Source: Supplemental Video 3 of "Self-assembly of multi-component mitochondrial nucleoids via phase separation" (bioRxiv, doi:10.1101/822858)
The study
The authors ask how mitochondrial nucleoids, the non-membrane-bound packages of mitochondrial DNA (mtDNA) and protein, are organised. They use purified components, HeLa cells, and skin fibroblasts from healthy donors and from patients with the premature aging disorder Hutchinson-Gilford Progeria Syndrome (HGPS).

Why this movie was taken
It is one of a set following nucleoids in live cells under stress. These are live primary HGPS skin fibroblasts, incubated for about 30 min with the DNA intercalator ethidium bromide before imaging, and filmed under phototoxic conditions on a laser scanning confocal. MitoTracker Deep Red marks mitochondria (magenta); PicoGreen marks mtDNA (green). The upper panel shows both colours merged; the lower panel appears to be the green channel alone of the same field. Each frame is a maximum intensity projection of a z-stack, one every 30 s; the printed clock (read as min:s) runs from 00:00 to 19:30. Scale bar 2 µm.

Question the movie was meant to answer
What, if anything, happens to the mtDNA signals and the mitochondria over time under these conditions?

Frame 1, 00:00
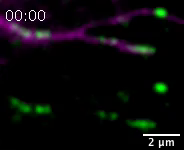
The system is a branched mitochondrion in a living HGPS fibroblast, carrying its genome as discrete nucleoids inside the matrix. Each nucleoid is mtDNA packed with proteins, chiefly TFAM, which binds, bends and compacts it. In other mammalian cells most nucleoids are about 100 nm across, hold one or a few mtDNA copies and stay spaced along the tubule, which helps distribute genomes as mitochondria fuse and divide. If nucleoids are condensates, they could merge when brought into contact. Ethidium bromide intercalates into mtDNA and unwinds it, while intense illumination of dye-loaded mitochondria probably generates reactive oxygen species. The experiment asks whether this stress alters nucleoids, their carrier tubules, or both.

At the start, the MitoTracker-labelled network is still tubular, with a trunk forking into two thin branches. Its mtDNA is already unevenly packaged: small, separate nucleoids sit along the lower branch, an elongated body about 1.5 µm long fills its tip, and paired or chained bodies occupy the trunk. A bright, rounded body about 0.8 µm across on the upper branch is wider than its tubule and shows little MitoTracker. These large bodies probably contain several nucleoids, clustered or merged before filming, although blur exaggerates their size and ethidium can alter PicoGreen brightness.

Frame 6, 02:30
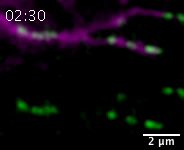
The nucleoids are redistributing along a network that remains tubular: large mtDNA bodies come apart while small neighbours come together. On the upper branch, the bright rounded body stretches by 00:30 and resolves into two by 01:00. Each then stays dimmer than the original, which fits its mtDNA being shared out, although a second nucleoid could have arrived from beyond the field. The elongated body at the lower tip separates, closes up again at 01:00, then remains as two from 01:30. These reversals suggest that the large bodies were clusters of distinct nucleoids, or loosely joined ones, rather than permanently fused.

Farther back on the same branch, the two small nucleoids draw together and by 02:30 appear as one compact, brighter body. This could be coalescence or just pairing below the resolution limit. Matrix diffusion and tubule movement probably drive these encounters. MitoTracker shows no clear swelling, so nucleoid rearrangement does not yet require collapse of the tubules.

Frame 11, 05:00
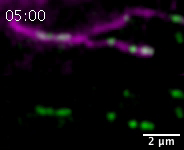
The nucleoids keep making and breaking contact inside an intact tubule, which favours loose clustering over rapid fusion. In unstressed HeLa cells they also attach and detach often, about twice each in 2 min (PMC5595809), so this much is normal behaviour. On the lower branch, the inner neighbour and the tip body run together at 03:30, then resolve again by 04:30 as two compact nucleoids about 0.7 µm apart. The tip draws back about 0.3 µm at 03:00 and then holds still, so the joining and parting at 03:30 to 04:30 are movements of the genomes within the matrix rather than effects of tubule retraction.

In the trunk, the mtDNA chain shifts nearly 1 µm toward the fork, mostly after 04:00. The nucleoid just beyond the fork hardly moves, so this is not drift of the whole network. The chain's internal spacing changes, but no lasting merger is evident. By contrast, that nucleoid, formed from the earlier pair, stays compact, which strengthens the case for stable association without proving coalescence.

An mtDNA body appears off the upper branch with little MitoTracker around it; it may belong to a faintly stained mitochondrion entering the field. The tubules still show no clear swelling.

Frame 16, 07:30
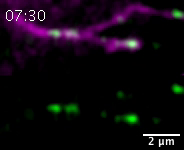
The lower branch is shortening and thickening, and its retreating tip gathers mtDNA into one compact body. The tip draws back about 0.7 µm while the fork moves slightly the other way. The inner neighbour touches the tip nucleoid at 05:30 and is no longer resolved from 06:00 to 07:00. By 07:30 the tip body is rounder and brighter, which fits coalescence or tighter packing, though the same pair has separated before.

A dim nucleoid then sits just behind the tip. It could be shed from that body or come from the nucleoid beyond the fork, which dims, stretches by 07:00 and is smaller at 07:30. This weakens my case that that nucleoid was a stable merger. The trunk chain also closes up, then resolves into two bodies.

MitoTracker shows the branch end growing into a club from 05:30 to 06:00, wider than before, on a faint thin neck. This is probably matrix piling up as the tip retreats, though early swelling could add to it; photo-oxidised mitochondria in HeLa cells also shorten and swell (PMC10691360). A side bulge at 07:30 may be buckling of the shortened tubule. The off-branch mtDNA brushes the tip at 05:30, is separate again at 06:00, then fades, still lacking clear MitoTracker.

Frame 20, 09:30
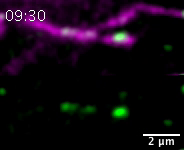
The lower branch is now a short, thickened segment whose mtDNA has gathered into one large nucleoid body. The tip body rounds up by 08:00 as its nearest neighbour is no longer resolved, spreads into two lobes at 08:30 to 09:00, then closes into a single bright oval at 09:30. This looks like two nucleoids coalescing under confinement, but rotation or tight pairing could look the same. The body also sits farther back from the tip, with MitoTracker on both sides, so it has moved within the matrix as well as with the tubule.

The side bulge is gone by 08:00, so it was probably buckling rather than early swelling. The lower branch joins the fork through a neck that stays faint in MitoTracker throughout, and the base of the upper branch also thins at 09:30. Thin tubule or pre-fission constriction could explain this; neither branch has separated.

The trunk chain stretches toward the fork and dims in places. A faint nucleoid seen at the fork at 08:30 may have crossed from the lower branch and joined it. The genomes there remain in a loose chain.

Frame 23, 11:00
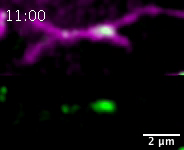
The large nucleoid has left the lower branch and met the trunk's mtDNA at the fork, so genomes from two arms now share one body. It stays put through 10:30, then moves back about 0.9 µm by 11:00, leaving behind a thin MitoTracker-labelled tip without visible mtDNA. This step was therefore mostly movement through the tubule, not tip retraction. The trunk's leading nucleoid creeps forward to meet it, and the 11:00 body is longer, with a trunk-side shoulder, which fits incomplete coalescence or close contact.

The faint lower-branch neck fills with MitoTracker by 10:30, so it was an open passage rather than a completed constriction, and the genomes crossed it. The fork also shifts forward as the branch bases come together, probably helping bring the genomes into contact. The tubule widens around the body, perhaps stretched by its cargo or swelling locally. The dim upper-branch nucleoid disappears by 11:00; joining is possible but unseen.

Behind the remaining trunk nucleoids, a MitoTracker-labelled arm now meets the trunk, through fusion or overlap in projection.

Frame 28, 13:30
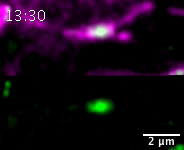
The network is breaking up around its collected mtDNA, leaving one large nucleoid body in a short segment cut off from the trunk. The trunk narrows to a neck beside the segment at 13:00; by 13:30 that side of the segment ends bluntly and MitoTracker toward the trunk drops to the level of the surrounding haze. The outer upper branch also loses its connection by 13:00, and the gap stays empty at 13:30. Its bulbous end has moved back about 0.6 µm since 12:00, as if a tubule under tension had parted. Both breaks fit fission, which Drp1 could drive under oxidative stress, or simple rupture of overstretched tubule; very thin connections could go undetected.

The lower branch narrows at its base from 11:30 and rounds into a swelling with no visible mtDNA, but MitoTracker still bridges it to the segment, most strongly at 13:00, so it has not clearly separated.

The nucleoid body's trunk-side shoulder comes and goes, but it stays one body, strengthening the case for coalescence. The trunk's small nucleoids approach it by 12:30, then nearly vanish; joining is possible but unseen. Brighter MitoTracker around the body probably reflects matrix gathered by retraction or local swelling, on top of a general brightening of the dye. The arm at the trunk fades by 12:00, favouring overlap over fusion.

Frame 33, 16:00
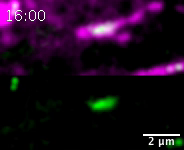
The isolated segment is contracting around its collected mtDNA, and the breaks that freed it persist. The outer upper-branch gap stays empty of MitoTracker from 14:00 to 16:00, as expected of a lasting break rather than a passing constriction. The trunk side also stays cut: a thin MitoTracker arm, probably the trunk remnant, creeps back toward the segment by 16:00 but remains about 0.9 µm short. The mtDNA-free lower swelling keeps touching the segment, so its separation is uncertain.

The remaining upper branch stays attached and beads into swellings joined by thin necks by 16:00, probably pearling from membrane tension or osmotic stress. The segment's trunk-side end draws back about 0.6 µm and becomes rounder and brighter, as expected if a free end is pulling its matrix inward.

Faint trunk mtDNA reaches the large nucleoid body as a tail at 14:30 to 15:00, then can no longer be distinguished at 15:30, which supports joining. The body stays single but elongated, its shape probably set by the tubule or slow internal relaxation.

Paired nucleoids in neighbouring mitochondria largely remain resolvable, so proximity alone does not ensure coalescence.

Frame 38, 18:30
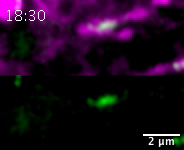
The upper branch breaks up further while the collected mtDNA stays in one uneven body. By 17:00 the bead at the end of the branch has pulled away, leaving a clear gap at 17:00 to 17:30, and the shortened branch's other swellings smooth out. Pearling was thus reversed along the branch, while the neck at the bead probably parted. From 18:00 the two ends lie closer together, with faint MitoTracker between them, so a thin connection or re-contact cannot be excluded. The lower swelling remains beside the segment without visible mtDNA, and the arm on the trunk side approaches to within about 0.5 µm.

The large nucleoid body becomes compact and dimmer by 17:30, shows two faint lobes at 18:00, and at 18:30 is a bright oval with a small trunk-side bead on a thin bridge. The dip at 18:00 recovers within 30 s while a neighbouring pair stays as bright, so it is more likely a change of depth than loss of mtDNA. The bead could be a nucleoid that never fully merged, perhaps one from the trunk, or material drawn out of a viscous body. Either way, the mass is not yet a relaxed droplet.

MitoTracker falls by about a quarter in the segment and more in the neighbouring tubule between 18:00 and 18:30. The cytoplasmic haze, which peaks at 18:00, falls too, and the detached bead does not dim, so dye release from depolarised mitochondria is not established; bleaching or focus could explain the fading. A diffuse PicoGreen patch away from the tubules is too faint to call released mtDNA.

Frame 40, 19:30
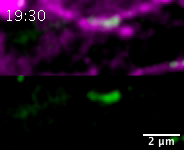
The collected mtDNA ends as one elongated, uneven body, so the loosening does not become a split. The trunk-side bead draws in to a tail by 19:00, then by 19:30 becomes a broader lobe on a thicker bridge, and the body reaches about 1.8 µm. mtDNA probably redistributes through a continuous, viscous body, although two lobes in close contact could look the same. This partly restores the case for coalescence, but the body has not relaxed into a sphere.

The segment's isolation may be ending. The MitoTracker-labelled arm on the trunk side, probably the trunk's remnant, reaches the segment at 19:30, and MitoTracker at the junction rises above the haze; refusion or simple overlap would look alike. The thinning upper branch still reaches the segment and is again joined by MitoTracker to its outer bead. The mtDNA-free lower swelling is round and most nearly separate at 19:00, then touches the segment again at 19:30, so fission there remains unproven. MitoTracker in the segment holds at its lowered 18:30 level without falling much further, which gives no support for progressive depolarisation.

Overall, this stressed mitochondrion shortened, broke from its trunk and outer branch, and gathered its scattered genomes into an enlarged body beside a swelling without detectable mtDNA. Retraction and confinement probably drove many of the encounters, and condensate-like cohesion may have kept the genomes together.

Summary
MtDNA is packed with TFAM into nucleoids that move within mitochondrial tubules, so tubule shape influences which genomes meet. At 00:00 this branched mitochondrion carries separate and clustered nucleoids along its trunk and branches. Until about 05:00 they repeatedly join and separate in an intact tubule, as loosely associated bodies would; unstressed HeLa nucleoids do this too (PMC5595809). From 05:00 to 09:30 the lower branch shortens and thickens, and its mtDNA gathers into one large body, which moves back and meets trunk mtDNA at the fork by 11:00. The outer upper branch parts by 13:00 and the trunk by 13:30, leaving the body in a short segment that contracts. The rest of the upper branch beads, and its end bead pulls away by 17:00. A lower swelling without visible mtDNA stays beside the segment. By 19:30 a trunk-side arm touches the segment again and the end bead is rejoined. The body varies in shape, with two faint lobes at 18:00, but ends as one elongated mass. Retraction and confinement probably drove many encounters, while cohesion between nucleoids may have held them together. Some mtDNA on the upper branch left the field, so not every genome is accounted for.

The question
The movie answers this partly. Under these conditions scattered mtDNA signals become fewer and larger while their mitochondrion shortens and fragments: compare 00:00 and 05:00 with 11:00, 13:30, 17:00 and 19:30. Enlargement is clear: the largest body near the start covers about 0.5 µm², the gathered one 0.8 to 1.0 µm² from 11:30 to 15:30. Liquid-like coalescence is plausible but unproven, because the early contacts reversed, a bead reappeared at 18:30, and the final body is not round. Tight clusters could look the same at this resolution; swollen A549 mitochondria hold several nucleoids that stay discrete (PMC7993880). Redistribution precedes the breaks, although branch shortening accompanies the main gathering. In the companion movies of phototoxic conditions, nucleoids also run together into a lasting larger body in HGPS cells without ethidium and in healthy-donor cells with it, so neither ethidium nor the HGPS background is required. None of these movies lacks the light stress, so its role is not isolated, and MitoTracker fading here does not show membrane depolarisation.

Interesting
First, retraction may yield mitochondrial pieces without mtDNA. The lower tip has no visible mtDNA from 11:00 and becomes a round swelling, but it still touches the segment, being most nearly separate at 19:00. I am fairly sure of the missing signal, much less sure of genome loss or fission. Anti-DNA and TFAM staining with an outer-membrane marker, imaged by correlative electron microscopy, would test both.

Second, nucleoid contacts reverse early but last longer once the tubule has shortened, while a neighbouring pair stays resolvable at 17:30. Confinement, or stress that makes nucleoids stickier, could explain this; my confidence is moderate. Super-resolution imaging of photoconvertible TFAM, with and without Drp1 inhibition, could distinguish mixing from clustering. Fluorescence recovery would show whether the irregular final body is viscous or gel-like.

Third, diffuse PicoGreen signal appears away from the main segment late, most clearly at 18:00 and 19:30. It could be released mtDNA, but dye leakage, other nucleic acids or out-of-focus signal are as likely, so my confidence is low. mtDNA in situ hybridisation, cytosolic-fraction PCR and cGAS recruitment would test it.

